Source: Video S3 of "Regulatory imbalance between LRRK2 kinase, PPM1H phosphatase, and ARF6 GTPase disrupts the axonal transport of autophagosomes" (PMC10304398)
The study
The authors live-image autophagic vesicles in axons of cultured neurons and vary LRRK2 kinase activity, or PPM1H, a phosphatase that removes phosphate from LRRK2-phosphorylated RAB GTPases.

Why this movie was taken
It compares three transfections in primary cortical neurons from Lrrk2-p.G2019S knock-in mice (a kinase-activating mutation), imaged at 7 days in vitro at 37°C. Three stacked strips each show a stretch of mid-axon: GFP alone (top), GFP-PPM1H WT (middle), GFP-PPM1H H153D, catalytically inactive (bottom). The grey signal should be mScarlet-LC3, a marker of autophagic vesicles; the GFP constructs are not evidently shown. Coloured arrowheads (red, cyan, white) are added; their meaning, and which end is toward the soma, are not stated. Spinning disk confocal, acquired at 1 frame/s for 5 min; printed clock 00:00 to 04:56 (read as min:s). The lower two strips are blank in the last frame; the reason is not stated. Scale bar 5 µm.

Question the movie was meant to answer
How do LC3-labelled vesicles behave along the axon in each of the three conditions?

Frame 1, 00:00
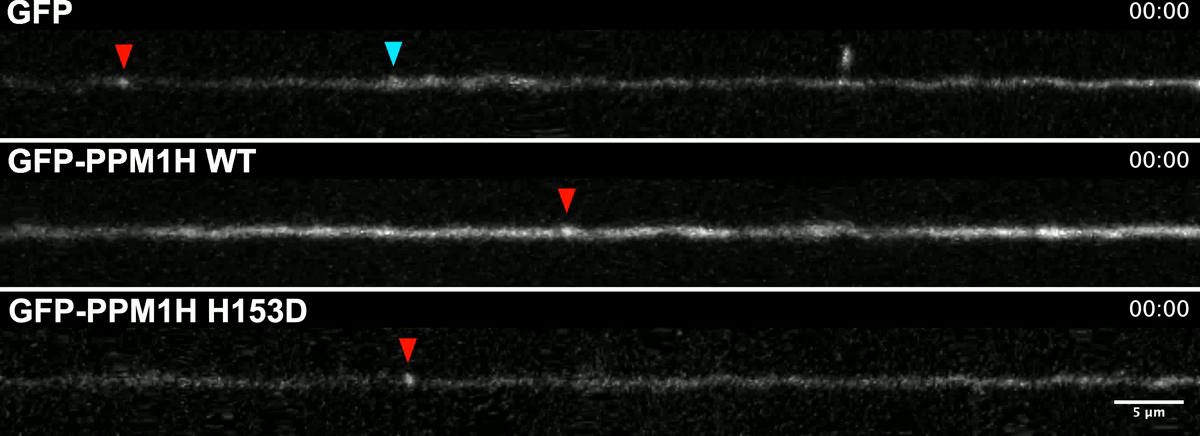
Each strip follows a stretch of mid-axon from a cortical neuron whose Lrrk2 carries the hyperactive G2019S mutation. From other work, axonal autophagosomes form mainly near the distal tip, enclose worn proteins and organelles, and travel toward the soma on microtubules whose plus ends point away from it. Dynein drives this trip, while kinesin is also aboard and must be held in check. The vesicles fuse with lysosomes along the way, so transport and degradation are linked. Hyperactive LRRK2 over-phosphorylates RAB GTPases, which recruit the motor adaptor JIP4; this is thought to activate kinesin and set up a tug-of-war that stalls vesicles. PPM1H removes the phosphate, so the wild-type enzyme should restore steady transport, whereas GFP alone or catalytically dead H153D should not.

At the start, most mScarlet-LC3 appears spread through the axoplasm as a continuous line, probably the soluble pool not attached to membranes. Candidate autophagic vesicles barely rise above it: two are marked in the GFP axon and one in each PPM1H axon, clearest in H153D. The brighter line with PPM1H WT may simply reflect higher reporter expression. A single frame cannot reveal direction, speed or pausing, so the three conditions cannot yet be compared.

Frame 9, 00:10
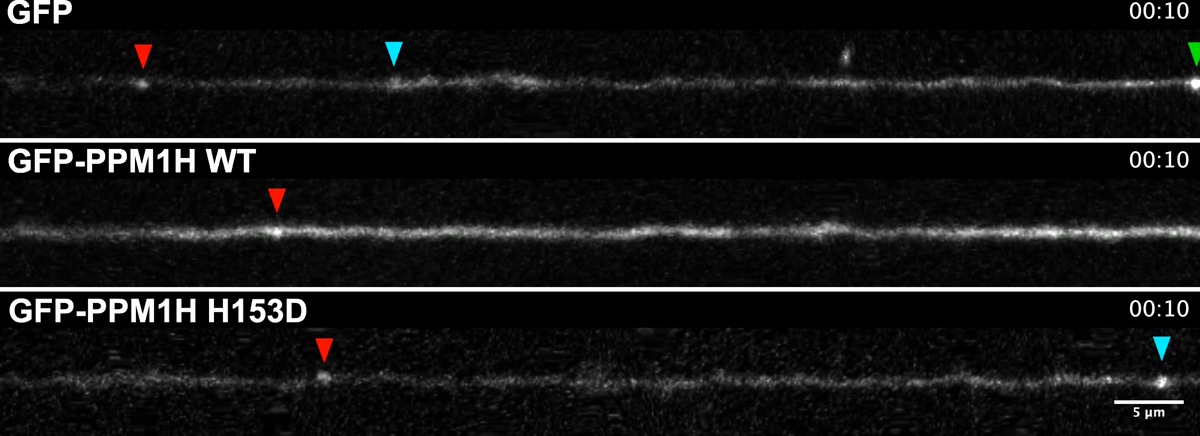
The vesicle in the PPM1H WT axon behaves like cargo under one dominant motor: it covers about 20 µm in 10 s, roughly 2 µm/s, changing pace but never visibly reversing. That run is probably dynein-driven travel toward the soma, although the axon's polarity is not given.

In the GFP axon, one LC3 vesicle instead shuffles over about 1 µm, including a brief step back, and ends slightly displaced the opposite way; the other stays essentially in place. This fits opposed motors under hyperactive LRRK2, though tethering or loss of microtubule contact could also hold a vesicle. A bright third vesicle is just entering this axon.

The H153D vesicle sits nearly still for about 5 s, then moves about 6 µm in the same direction as the WT one, so its dynein is probably competent but intermittently engaged. A second vesicle enters at the far end and moves promptly the same way. Too few vesicles have been followed to attribute these differences to PPM1H.

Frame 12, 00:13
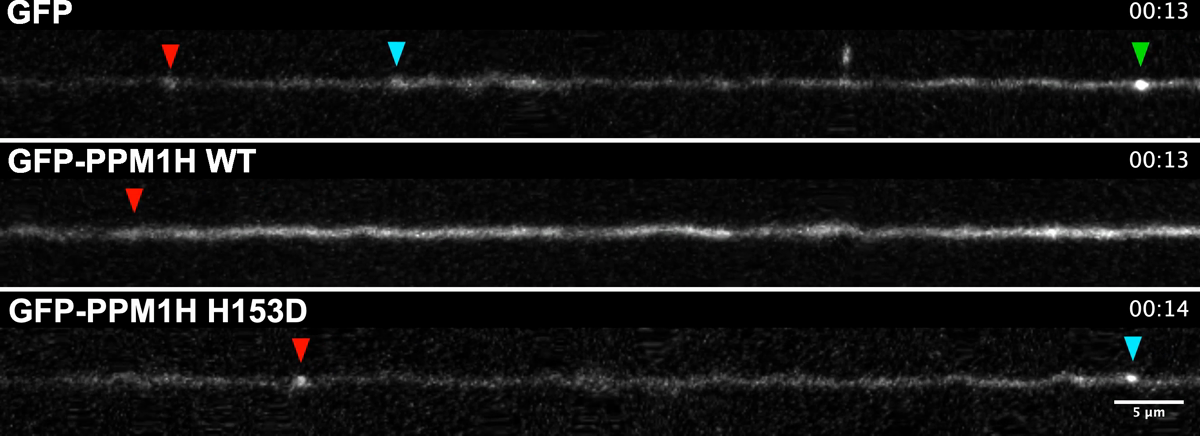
The PPM1H WT vesicle is accelerating rather than tiring. It covers about 1.5 µm in the first step of the clock, just over a second, then a little over 4 µm in each of the next two, so its speed rises from about 1.3 to 3.5 µm/s with no pause or reversal. That is faster than the roughly 1 µm/s of many dynein-driven cargoes, so several dyneins are probably pulling with little opposition. Its LC3 spot is barely distinguishable by the end, perhaps from motion blur or focus.

In the GFP axon, two vesicles now travel in opposite directions: the bright newcomer moves about 4 µm the way the WT vesicle goes, slowing throughout, while the shuffling one dips back, then jumps about 2 µm the other way. Whatever the axon's polarity, both plus- and minus-end motors can therefore drive LC3 vesicles here, as a tug-of-war predicts. The third stays put.

Both H153D vesicles advance only about 2 µm; one stalls, then speeds up, while the other moves, then stalls, so motor engagement looks intermittent.

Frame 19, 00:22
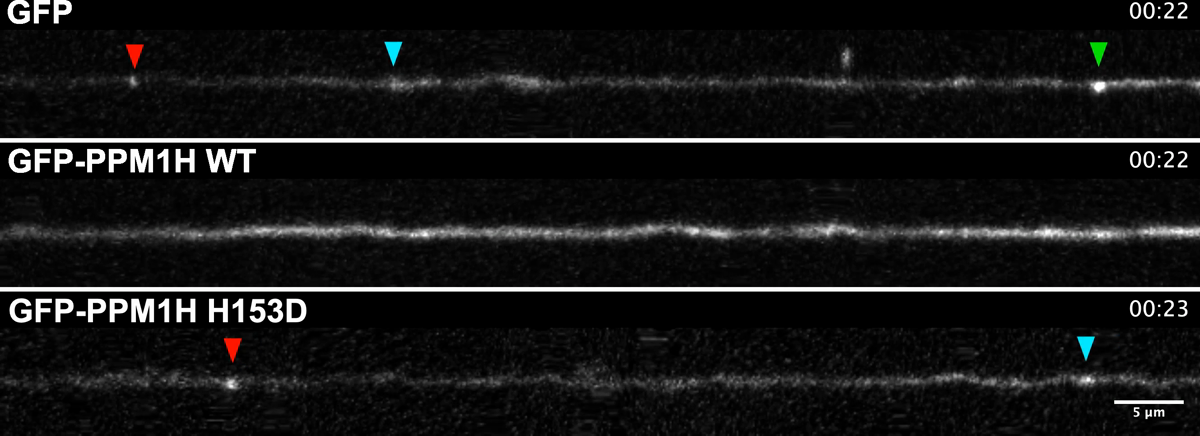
The PPM1H WT vesicle completes a one-way run, covering about 9 µm in some 4 s and leaving the field by about 00:17 with no visible reversal. It is still going at roughly 3 µm/s, so the drive that built up by 00:13 is kept, although its LC3 spot is too faint near the end to time each step.

In the GFP axon, the shuffling LC3 vesicle goes about 1 µm further the opposite way, reverses around 00:16, runs some 3 µm in the WT vesicle's direction, then stalls. The bright vesicle pauses, moves a similar distance the same way, and stalls too. The vesicle between them barely moves, so the axon itself is not sliding. A clean switch on one vesicle fits kinesin and dynein trading control, though the motors are not seen.

One H153D vesicle now moves steadily at about 0.5 µm/s, while the other sits for some 8 s and then jumps almost 3 µm. Stalling is therefore not uniform without active phosphatase, perhaps because vesicles differ in phospho-RAB or adaptor load.

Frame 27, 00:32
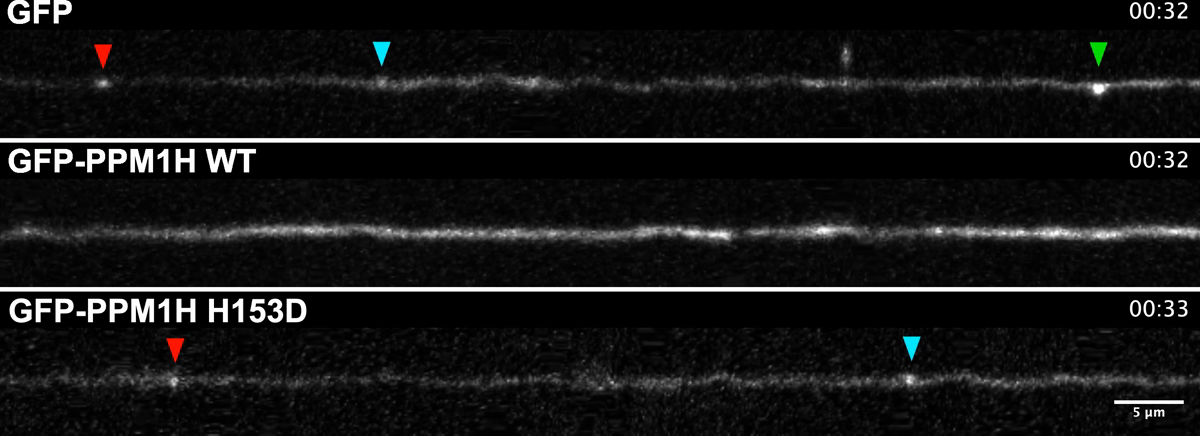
The H153D axon now makes the case against a simple transport block: its trailing vesicle travels about 12.5 µm in 10 s in the same direction as before, including a stretch near 2 µm/s, then almost stops in the final second. Its partner pauses briefly, advances about 3.5 µm, then slows. Dynein can therefore probably still drive fast runs without added phosphatase activity, so excess phospho-RAB may act mainly by making runs stop more often, which needs longer observation to test.

In the GFP axon, the formerly shuffling vesicle jitters within about half a micrometre until 00:30, then escapes, gaining about 2 µm in the WT vesicle's direction. The middle vesicle shifts over 1 µm that way and partly returns, though its LC3 signal is faint. The bright vesicle, after its earlier run, is held in place; balanced motors or anchoring would look alike.

No vesicle is marked in the PPM1H WT axon. A dim, unmarked LC3 enrichment there creeps a little over 2 µm in the usual direction, but it lies at a bend of the axon, so a change of shape could look the same.

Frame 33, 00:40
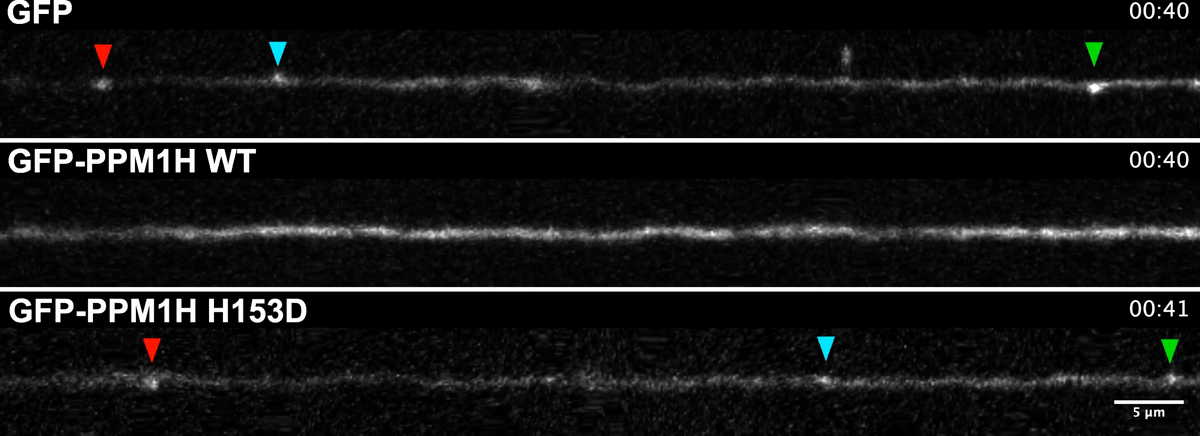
Stalling in the GFP axon is reversible and set vesicle by vesicle. The middle LC3 vesicle, which had stayed almost in place for half a minute, runs about 8 µm in 4 s in the direction the WT vesicle took, then stops abruptly at 00:36 and holds. Its neighbours stay parked, one wobbling within about half a micrometre and the bright one barely drifting. An axon-wide cause such as low ATP is therefore unlikely. The middle vesicle had functional motors all along, probably dynein released from kinesin's opposition or from a tether, then blocked again.

The H153D vesicles show the same stop-and-go pattern. The trailing one pauses, advances about 3 µm, nearly stops, then jumps 2 µm; its partner sits for about 6 s before moving over 1 µm. A third vesicle enters at roughly 1.5 µm/s, all the same way. This strengthens the idea that pausing, more than run speed, limits progress here. The WT axon has no marked vesicle to compare; its dim LC3 enrichment moves about 4 µm further the same way.

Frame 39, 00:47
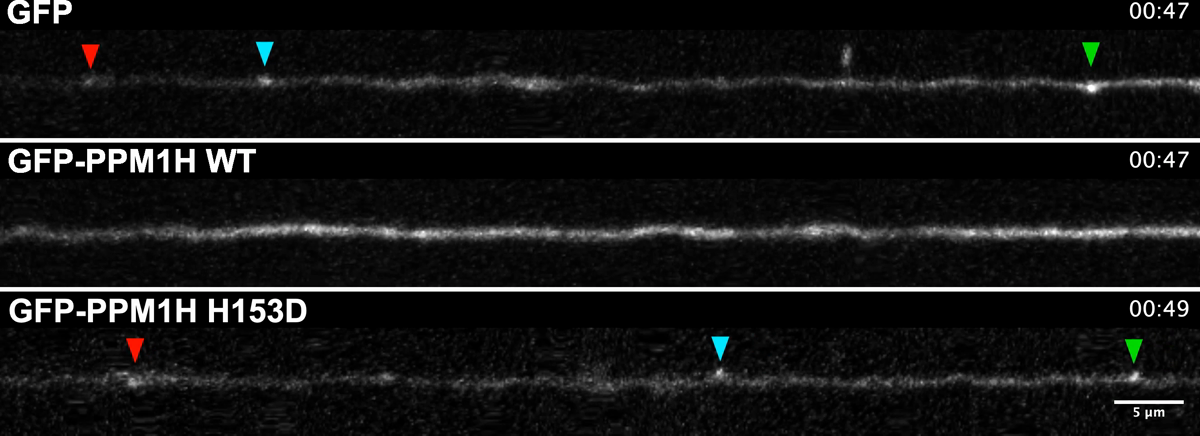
The H153D axon shows pausing and running on three LC3 vesicles at once, each on its own schedule. The middle one covers almost 8 µm in 8 s, but in bursts: about 2 µm, a hold until about 00:45, roughly 5 µm by 00:48 at about 2 µm/s, then another halt. The newcomer, which entered fast, sits still for about 7 s, then jumps more than 2.5 µm in the last second, while the leading vesicle only creeps 1 µm. All move the same way and none visibly reverses, so these stops may reflect tethering or motor disengagement as much as kinesin pulling back.

In the GFP axon, by contrast, LC3 vesicles make small two-way moves. The middle one slips back about half a micrometre, then steps forward 1 µm; the leading one gains slightly over 1 µm and slips back a little. Opposed motors would explain this, though some lies near localization error. The bright vesicle stays parked.

The PPM1H WT axon still offers no marked vesicle.

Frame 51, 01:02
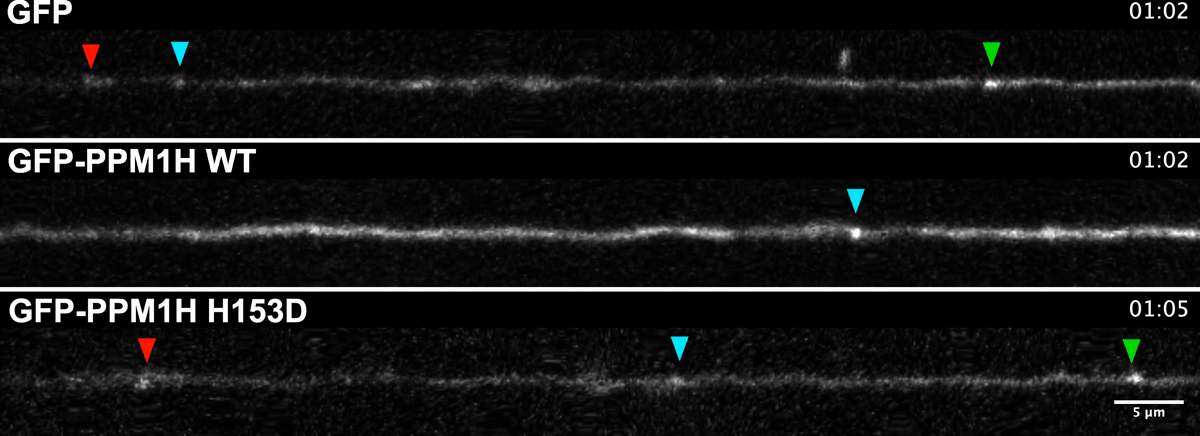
A second LC3 vesicle enters the PPM1H WT axon and repeats the first one's behaviour: it covers about 21 µm in 12 s, roughly 1.8 µm/s, in the same direction. Its pace dips to under 1 µm/s around 00:52 to 00:55 and then recovers, without a visible stop or reversal. Two matching runs strengthen the case for sustained, probably dynein-led transport when phosphatase is active, though the sample is still tiny.

In the GFP axon, the long-parked bright vesicle breaks free and gains about 8 µm by 01:00, then slips back almost 1 µm. The middle one restarts after 00:52 and advances some 6 µm. The leading vesicle meanwhile travels over 1 µm the opposite way and returns, so opposing motors are probably engaged on it.

The H153D vesicles mostly stall: the rear one stays put, and the middle one holds for about 10 s before moving roughly 2 µm. The leading one creeps almost 1 µm backward, so my "none reverses" no longer holds and motor opposition becomes more plausible here too.

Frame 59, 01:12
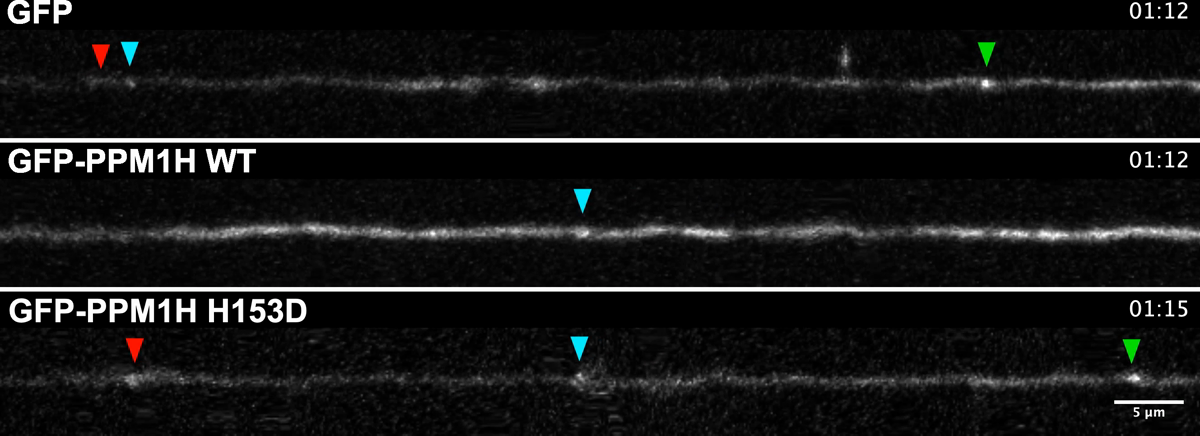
Motor opposition is now clearest in the GFP axon. The bright LC3 vesicle keeps retreating after its earlier slip, backing up another 1.6 µm or so by 01:06, then snaps forward about the same distance within a second near 01:08 and parks. That out-and-back move is well above localization error, and is probably kinesin and dynein exchanging control rather than simple detachment. The middle vesicle advances almost 4 µm and halts by about 01:05, while the leading one drifts nearly 1 µm the opposite way, bringing the two within about 2 µm, but they stay separate.

The PPM1H WT vesicle extends its run by about 20 µm in 10 s with no visible reversal. It slows to about 0.7 µm/s until 01:05, then travels at 1.5 to 3 µm/s, so opposition is probably weak.

In the H153D axon, the middle vesicle moves about 7 µm in bursts, the leading one recovers nearly 1 µm, and the rear one stays fixed, now for some 25 s. Between the leading and middle ones, a faint unmarked LC3 spot appears to back up about 4 µm, though it is close to the noise.

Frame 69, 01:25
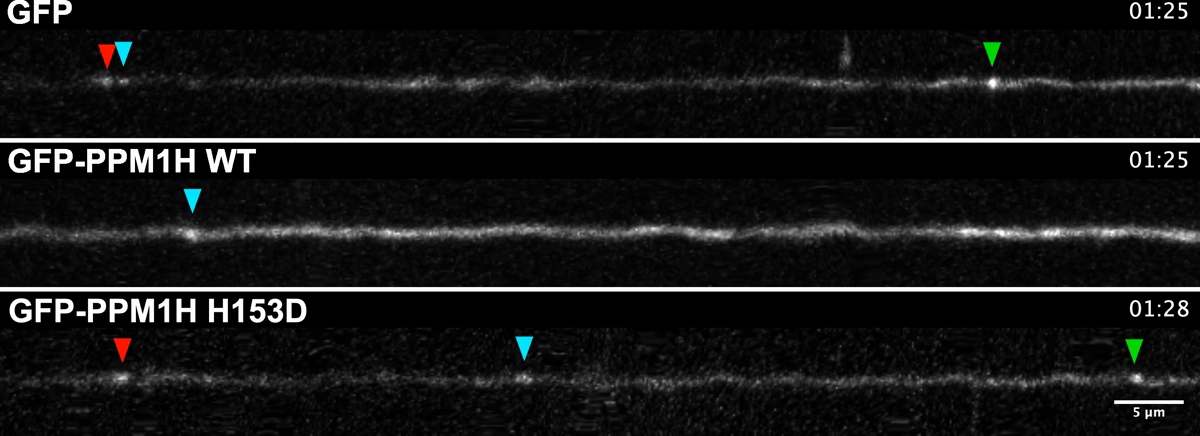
The leading H153D vesicle now gives this axon's clearest sign of opposed motors: on that strip's own clock it advances about 1 µm by 01:19, backs up as far by 01:24, then goes forward again. Simple detachment would not easily produce this, so kinesin probably competes with dynein here too, as it appears to with GFP alone. The middle vesicle holds for about 10 s, then runs almost 4 µm in 3 s, while the rear one stays fixed, which could equally be a tether.

The PPM1H WT vesicle covers about 28 µm in 13 s, slowing to roughly 0.7 µm/s around 01:16 to 01:18 before recovering to 2.5 to 3.5 µm/s. It never visibly reverses, so dynein seems to regain full drive without losing control. Well behind it, a dim, unmarked LC3 enrichment about 3 µm long has entered and advances some 13 µm the same way at a steady 0.9 µm/s. It is too broad for a single vesicle, so it may be a group of cargoes or a slight swelling of the axon around one.

In the GFP axon, the leading vesicle edges forward, then returns about 1 µm after 01:21 as the middle one moves slightly toward it. They are now just over 1 µm apart and still separate, so fusion is not shown. The bright vesicle only jitters.

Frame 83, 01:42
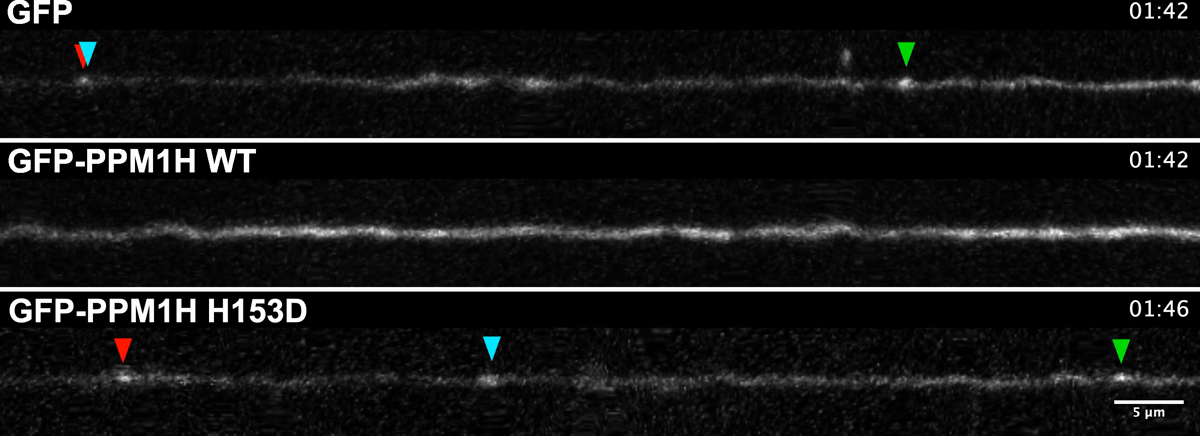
The two leading LC3 vesicles in the GFP axon repeatedly approach and part, suggesting each still answers to its own motors. They close to about 0.7 µm, the leader jumps almost 2 µm ahead by 01:33, then the follower catches up until they form one unresolved spot at 01:42. Docking or fusion is possible, but vesicles lying closer than the resolution limit would look the same. The bright vesicle runs about 6 µm in 8 s, then parks, another release and stall.

The PPM1H WT vesicle leaves the field after a final 12 µm in 6 s, near 2 µm/s, with no visible stop or reversal. This is the first vesicle followed across the whole field here, and it fits weak opposition to dynein. The broad, dim LC3 enrichment behind it continues at the same slow, even pace, and a second one enters around 01:38.

In H153D, the middle vesicle gains just over 2 µm and stalls, and the leader stops shuttling. The rear one, long fixed, now shifts almost 1 µm forward, back and forward again, which weakens a rigid tether and suggests opposed motors or a loose attachment.

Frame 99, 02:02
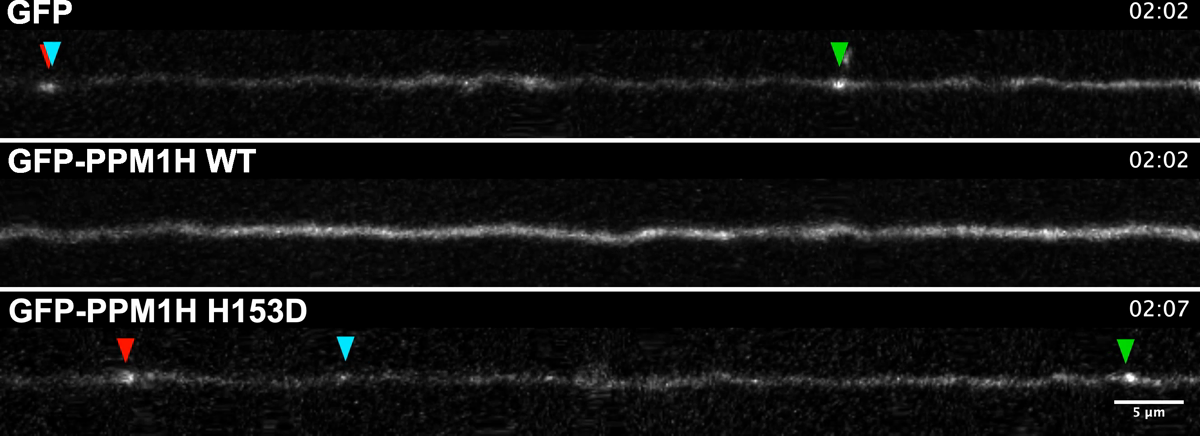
In the GFP axon, the two leading LC3 vesicles now behave as one unit, which strengthens the case for docking or fusion raised at 01:42. Their shared spot holds until about 01:52, slips back nearly 1 µm by 01:56, then advances about 2.7 µm in 2 s and 1 µm more. Separate motor teams would be unlikely to match both moves by chance, yet mixing of contents is not shown and the spot is still unresolved. Opposed motors probably still act on the joined cargo. The trailing bright vesicle releases again after 01:52 and gains almost 5 µm, slowing as it comes level with the small LC3-positive projection beside the axon.

In the H153D axon, the middle vesicle covers about 10 µm in 21 s: a burst reaching 2 µm/s and a second near 0.9 µm/s flank a slow stretch from about 01:54 to 02:01, without visible reversal. Its neighbours barely move, so stalling remains specific to each vesicle.

The PPM1H WT axon has no marked vesicle, but its two broad LC3 enrichments keep travelling one way at 0.8 to 0.9 µm/s without pausing; the first fades by about 01:56. Something in this axon therefore still moves steadily, though whether it is autophagic is unknown.

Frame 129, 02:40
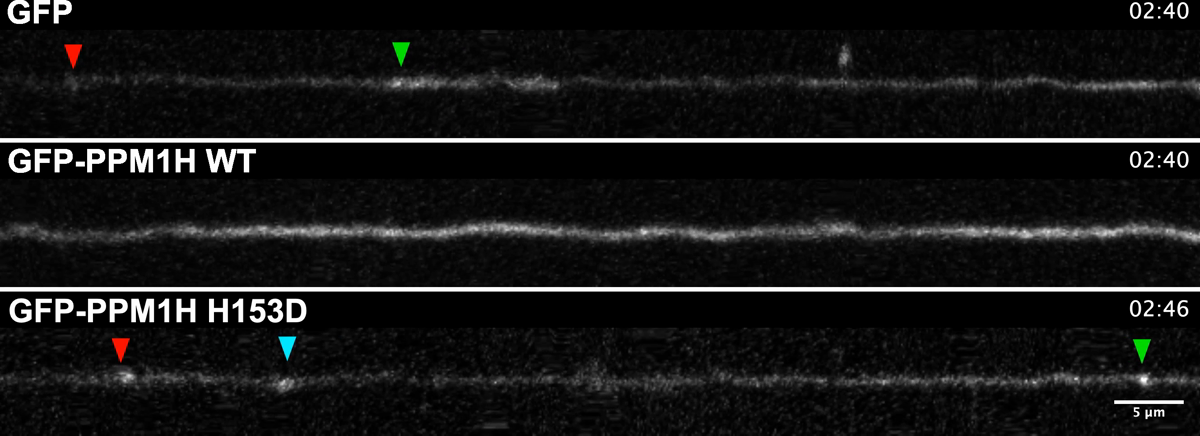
The two leading LC3 vesicles in the GFP axon come apart again, so my 02:02 reading of docking or fusion was probably wrong: they had most likely been close neighbours or loosely attached. By 02:15 they sit about 1 µm apart, the former follower now apparently ahead, and it leaves the field by about 02:18. The one left behind stalls until about 02:37, then backs up over 2 µm by 02:40, which suggests kinesin gaining control, although its LC3 signal is faint. Meanwhile the bright vesicle makes its longest run, about 32 µm in 38 s, but stops for some 7 s from about 02:25 before recovering above 1 µm/s. Hyperactive LRRK2 therefore does not abolish long-range, probably dynein-led transport, though it may interrupt it.

In the H153D axon, the middle vesicle holds for over 30 s, then advances 3 µm. The rear one creeps over 1 µm backward. The leader moves about 1.5 µm forward by 02:34 on its strip's clock and the same distance back by 02:46, which fits opposed motors or a yielding tether.

The PPM1H WT axon still has no marked vesicle; its second broad LC3 enrichment goes on at about 0.8 µm/s until it fades around 02:36.

